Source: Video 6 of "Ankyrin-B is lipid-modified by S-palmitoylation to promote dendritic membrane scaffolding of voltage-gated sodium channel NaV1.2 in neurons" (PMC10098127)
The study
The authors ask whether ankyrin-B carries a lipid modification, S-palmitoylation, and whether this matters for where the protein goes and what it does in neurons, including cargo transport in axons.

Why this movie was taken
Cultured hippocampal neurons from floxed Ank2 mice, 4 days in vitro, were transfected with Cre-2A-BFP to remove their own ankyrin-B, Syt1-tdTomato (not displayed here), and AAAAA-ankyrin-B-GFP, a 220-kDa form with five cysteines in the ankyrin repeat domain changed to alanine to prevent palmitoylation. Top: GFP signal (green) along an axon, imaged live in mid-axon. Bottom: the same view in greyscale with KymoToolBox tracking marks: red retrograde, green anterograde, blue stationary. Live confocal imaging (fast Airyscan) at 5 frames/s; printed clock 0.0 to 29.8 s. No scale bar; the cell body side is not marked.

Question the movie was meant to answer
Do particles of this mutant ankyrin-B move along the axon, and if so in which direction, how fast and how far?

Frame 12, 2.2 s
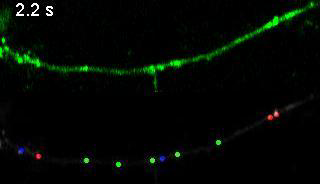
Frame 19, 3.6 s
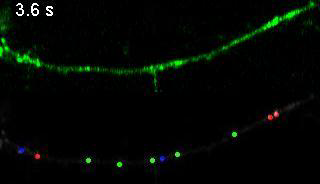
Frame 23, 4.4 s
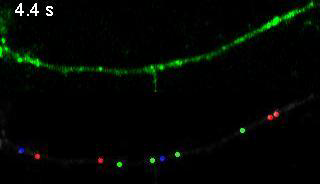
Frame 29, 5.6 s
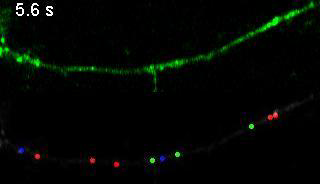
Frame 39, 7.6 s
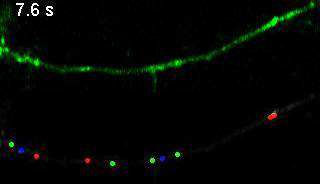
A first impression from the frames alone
An ankyrin-B organelle leaves a resident partner, reverses and returns to the same site. Seen: one GFP spot becomes two by frame 18. One stays; the other runs forward about two shaft widths, turns at about 4.4-5.0 s, comes back, parks beside the resident and merges with it by about frame 43. Established: bidirectional cargo can carry kinesin and dynein together. Inference: the return to the starting place suggests a local anchor or an elastic tether, and not just a random reversal. The turn is visible in the palmitoylation-deficient protein itself, so these five cysteines are not needed for ankyrin-B to stay on an organelle through a change of direction.

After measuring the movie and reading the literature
Axonal vesicle leaves, reverses, returns to resting spot
In one axon, one spot of mutant ankyrin-B moving together with the vesicle protein Syt1 ran about 2.4 micrometres, turned and came back to where it had started; across the paper's movies such returns are no more common than chance, and the paper's own figure shows this very event.

The test that the interpretation most needed came out against it. Using the authors' coloured marks, 5 of 15 Syt1 out-and-back events in four axons, and 3 of 12 ankyrin-B events in two, end within 3 px of their start. Shuffling the return lengths within movies gives 4.4 and 3.2 by chance (p=0.47 and 0.69; pooled Syt1 p=0.20). The Syt1 test would have caught 60% exact returns 98% of the time. It cannot exclude a rare anchor, and the automatic linking may swap particles at crossings.

The observation itself is sound, as one event in one axon. A spot resolves from a resident partner by frames 12-18, runs about 2.4 um, turns at frame 24, parks 1.3 um short of the resident in frames 31-38, and becomes unresolved from it at frame 40. Closeness is seen; fusion is not. Drift is negligible and no frames are repeated.

Movie 4 is the Syt1 channel of the same axon and clock, and the particle follows the same path there. It is thus a Syt1-positive particle. Whether its GFP signal is all ankyrin-B is less certain: spill-over from tdTomato cannot be tested without a single-label control, and the ratio test is weak.

A tether is disfavoured. The return fits constant speed better than slowing toward the parking place or the resident, although steps vary from 0.8 to 2.7 px and there are only eight points. A switch between motors is the usual explanation; no motor was observed. A later spot halts where the first run turned (x~100; 2 of 2 runs). A faint signal there before the first run fades by frames 45-60, and rises as large occur elsewhere on the shaft, so a fixed stopping place is possible but not shown.

Reversal near the start is not peculiar to the mutant: it occurs in the wild-type-rescue axon (Movies 3 and 5) and the control axon (Movie 1). The null axon (Movie 2) had only two runs and no reversals, too few to compare.

The paper prints this hook in the kymographs and traces of Fig. 5A and 5C and counts reversing particles, without significant difference between wild type and mutant. It concludes that Syt1 transport does not depend on ankyrin-B palmitoylation. The point about the five cysteines agrees with that and adds one example. Repeated return to shared pause sites is already described for presynaptic transport vesicles (PMC3103415).

Verdict: a real, ordinary reversal, already plotted; the anchor or tether inference is not supported.

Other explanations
1. Elastic tether: ~4%. No slowing toward the origin (8 points, one event), halt 1.3 um short of the resident.
2. Local stopping place(s) at x~81-89 and/or x~100: ~35% as a component. For: 2 of 2 rightward runs stop or turn at ~100; before either run there is a small raised signal there (GFP +12.8+-2.0, Syt1 +20.2+-3.3 over flanks, frames 2-15). Against: that rise is absent in frames 45-60 (+1.5+-1.5; +0.5+-1.5), Syt1 shows none in frames 95-132 (+1.0+-0.8; GFP +6.2+-0.7), and rises of equal or greater size occur elsewhere on the shaft. One trace also appears to pass the resident site, though an exchange of particles there cannot be excluded. Returns overall are at chance.
3. A random reversal that happened to end near its start: favoured as the complete account of the return, ~60%; this is the chance version of the best explanation, not separate from it.
4. A different particle returns: <3%; path continuous in both channels.
5. Tracking or display artefact: <2%.
6. Tomato spill-over makes the moving GFP signal: ~15-20%. Every clear moving GFP spot I saw has a Syt1 counterpart. G/R contrast differs between spots (0.70+-0.04, 0.45+-0.05, 0.35+-0.14, 0.56+-0.23), but two values are noisy and display scaling and bleaching weaken the test. No single-label control exists in these movies.

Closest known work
PMC3103415 (opened), the nearest: individual active-zone transport vesicles return repeatedly to a given pause site, and several pause there together, as described before for synaptic vesicle precursors. Differs: mean pause ~107 s for synaptic vesicle vesicles, different labels, no ankyrin-B. Left as new: only that mutant ankyrin-B signal accompanies one such event.
PMC10098127 (source, opened): same event in Fig. 5.
PMC7873188 (opened): synaptic vesicle precursors pause and sometimes reverse at fixed microtubule-end positions in C. elegans; no ankyrin-B.
PMC6674732 (Sabo 2006): not openable; known here only as cited.
PMC4674899 (abstract only): elastic tethering makes endosomes gradually stall.

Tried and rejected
Return to origin above chance: not found. Elastic recoil: fits worse. Lasting landmark at x~100: an early rise fades and is not unusual for this shaft (this corrects my earlier note of only a weak rise). Channel lag: peak at 0. Spill-over by ratio: inconclusive. Intensity conservation on splitting: too noisy and bleached. Tests that could not be run: single-label spill-over control, actin or microtubule markers, actin disruption, unscaled raw data.

